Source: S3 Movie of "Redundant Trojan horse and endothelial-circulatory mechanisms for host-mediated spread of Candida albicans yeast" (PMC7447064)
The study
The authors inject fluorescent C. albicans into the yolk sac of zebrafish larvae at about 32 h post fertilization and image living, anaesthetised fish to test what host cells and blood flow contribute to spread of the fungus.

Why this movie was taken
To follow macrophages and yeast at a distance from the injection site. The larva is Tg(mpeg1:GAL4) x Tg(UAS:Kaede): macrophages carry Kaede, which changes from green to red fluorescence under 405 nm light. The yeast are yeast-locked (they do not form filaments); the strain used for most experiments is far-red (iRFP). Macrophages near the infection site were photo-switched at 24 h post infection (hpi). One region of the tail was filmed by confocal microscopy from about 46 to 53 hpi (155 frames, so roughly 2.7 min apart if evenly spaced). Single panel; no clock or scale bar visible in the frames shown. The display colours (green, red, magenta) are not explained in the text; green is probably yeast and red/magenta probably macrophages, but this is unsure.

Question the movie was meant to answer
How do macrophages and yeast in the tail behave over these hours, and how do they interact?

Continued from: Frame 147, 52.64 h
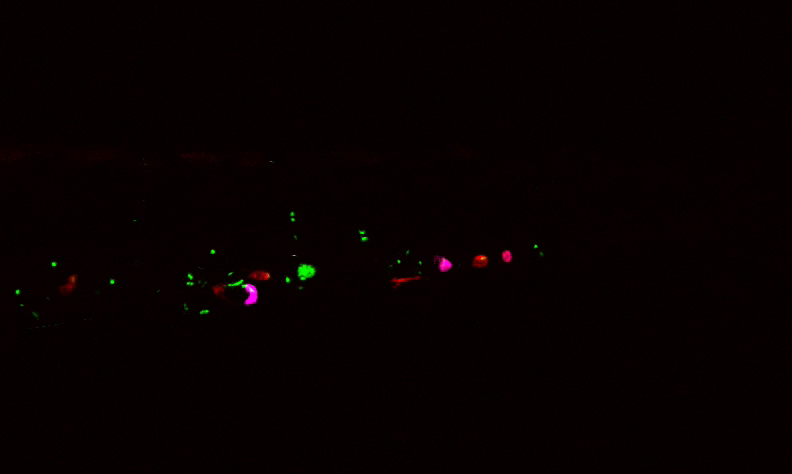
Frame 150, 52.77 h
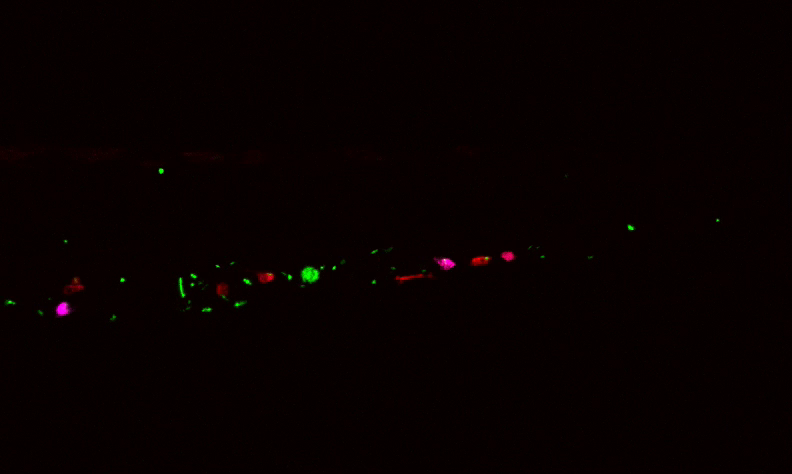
The carrier macrophage detaches and rides the flow again. Between 52.64 and 52.68 h its crescent vanishes, and a similarly bright cell with strong second signal appears roughly twelve body lengths away, further from the clump, beneath the outlying resident macrophages. If this is the same cell, it moved far faster than crawling allows, in the same direction as its earlier fast transit, which fits one vessel with steady flow. At 52.68 h its two macrophage signals are offset, so it was probably still moving between exposures. It then slips about half a body length further and rounds up, so it has probably adhered again.

It still carries yeast as it lands: a bright yeast spot overlaps it at 52.68 h and a faint one at 52.73 h. None is clear at 52.77 h, but the cell has dimmed too, so the yeast may be hidden in depth or lost. The long yeast body in the crescent's opening goes as the carrier leaves, and a rod of similar length lodges nearby and stays through 52.77 h. It could be that body relocated, and is probably a chain of unseparated yeast.

Other particles keep passing or lodging around the residents, which hold station and keep their spots. The clump rounds without clearly shrinking.

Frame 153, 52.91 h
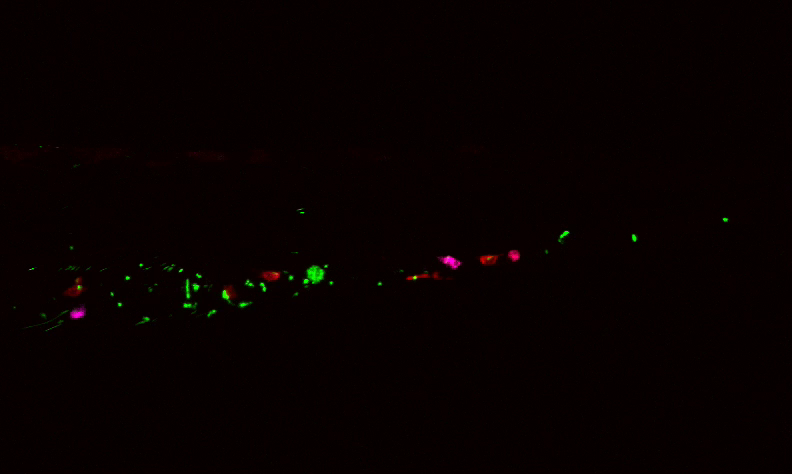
The tail now receives a surge of probable yeast, most of it outside any macrophage, so blood flow is probably carrying free fungi. Particles outside the clump rise from about 30 to 49 within one frame interval at 52.82 h, when streaks run along the upper edge of the row. By 52.91 h many lie between the clump and the outlying macrophages, and about half hold position from frame to frame. This rise is too fast for budding and the clump core hardly shrinks, so delivery from elsewhere is likelier; some marks may be one yeast caught repeatedly.

Residents collect some of it. The lobed cell gains a compact spot on its thin body at 52.86 h, and the macrophage on the far side of the clump's neighbour gains a large bright patch at its edge by 52.91 h. The hollow cell, the isolated macrophage and the clump's neighbour keep their spots, and the outlying pair keeps its old, dimmer one while a brighter second appears over it at 52.91 h. Attachment, uptake and depth overlap remain possible for the newest.

The carrier creeps nearly a body length back toward the clump, beyond larval drift and opposite its fast transit, suggesting upstream crawling after adhesion. It shows no clear cargo. The rod persists.

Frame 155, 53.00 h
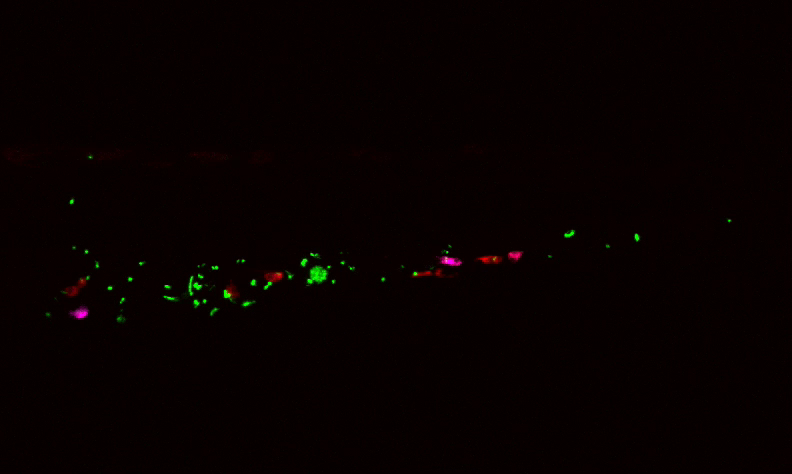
The probable yeast are now lodging rather than only passing through. The streaks along the upper edge of the row thin out and are gone by 53.00 h, and about two-thirds of the particles keep their places beyond the larva's slight drift. Flow may have slowed, or this batch may have adhered. Separate particles also settle on the upper side of the clump, whose core is unchanged, so it may be gaining yeast as well as shedding fragments. Others appear in a column rising from the outlying macrophages toward the dorsal tissue, perhaps along an intersegmental vessel.

Macrophage responses stay local. The hollow cell, the isolated macrophage and the clump's neighbour still hold their yeast spots, the lobed cell keeps its newer one, and the cell beyond the clump's neighbour keeps its bright patch at one edge. The outlying pair retains its old spot, but the brighter one is gone from over the body at 52.95 h, so that one was probably passing. The carrier stops creeping, without visible cargo. The rod bends, fitting a flexible chain of yeast.

No macrophage converges on the particles: residents sample what reaches them, while most yeast remain outside, so dispersal currently outpaces capture.

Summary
Macrophages hold the tail while blood delivers both macrophages and *Candida*, and residents take up a share of what passes. From 46.00 to about 50.5 h, most macrophages (identity inferred from signal) probe from near-fixed positions. One crawls in, turns back and leaves the field by 47.1 h, and a loose group advances and separates by 49.95 h. The probable yeast clump does not grow and attracts none of them.

Between 50.55 and 50.95 h, a bright macrophage already carrying yeast arrives, detaches, travels far faster than crawling, re-adheres and crawls past the clump. This fits repeated capture and release in a vessel. From 51.14 h the clump frays, and small particles begin passing and lodging. An outlying resident holds one from about 51.4 h. A burst at 52.05 h is followed within minutes by yeast signal inside three more residents, kept to the end. The carrier is displaced again by 52.68 h, still with yeast.

Free particles step up again at 52.82 h, from about 30 to 49, and most have lodged by 53.00 h. Budding could not produce such jumps; flow-borne delivery, with some local shedding, is likelier.

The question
The movie answers partly. Behaviour is clear: residents probe and occasionally crawl (46.00–49.95 h; one long run by 51.45 h), while a mobile macrophage alternates between adhesion and fast transit (50.73–50.95 h, 52.64–52.68 h). For interaction, the carrier keeps yeast through re-adhesion (50.77–50.82 h), supporting carriage, but touches the clump without evident uptake (50.86–50.95 h). Residents probably engulf passing yeast: spots stay with the outlying, hollow and isolated cells and the clump's neighbour for roughly one to one and a half hours. A yeast body extending from the carrier at 52.64 h could be release, engulfment or overlap. At 53.00 h most yeast still lie outside macrophages, so free spread is also supported.

One signal fills every macrophage and the second only some, in a proportion that differs strongly between cells, so the second is probably switched Kaede. The carrier, the isolated cell and the third member would then come from near the yolk, the hollow and lobed cells from elsewhere. Without a stated colour key, labelled vessels or depth, this origin, engulfment and release remain unproven.

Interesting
First, the carrier seems to arrive along the upper side of the row and return along the lower side (50.55–50.82 h), as in artery and vein. Only its last creep (52.77–52.91 h) opposes a transit on the same track, so upstream crawling after adhesion rests on one short episode. Labelled endothelium, faster imaging and a brief halt to flow would test this.

Second, neighbouring macrophages ignored a compact clump for hours, even after the carrier touched it, yet several probably took up free yeast. An unlabelled host cell may enclose and mask the clump; neutrophils are unlabelled here, and another movie of this study shows them moving with yeast in a tail vessel. Its breakdown could explain the fraying from 51.14 h. The contrast is fairly clear, but the cause is a guess. Neutrophil and endothelial reporters, a membrane label and a death marker would test it.

Third, particles arrive in steps (52.05 and 52.82 h) and then lodge locally. This could reflect release upstream, rupture of a host cell, or changing flow over a sticky vessel. The steps are clear; their source is not. Photo-switchable yeast tagged in the clump or yolk, with simultaneous flow measurement, could separate these possibilities.

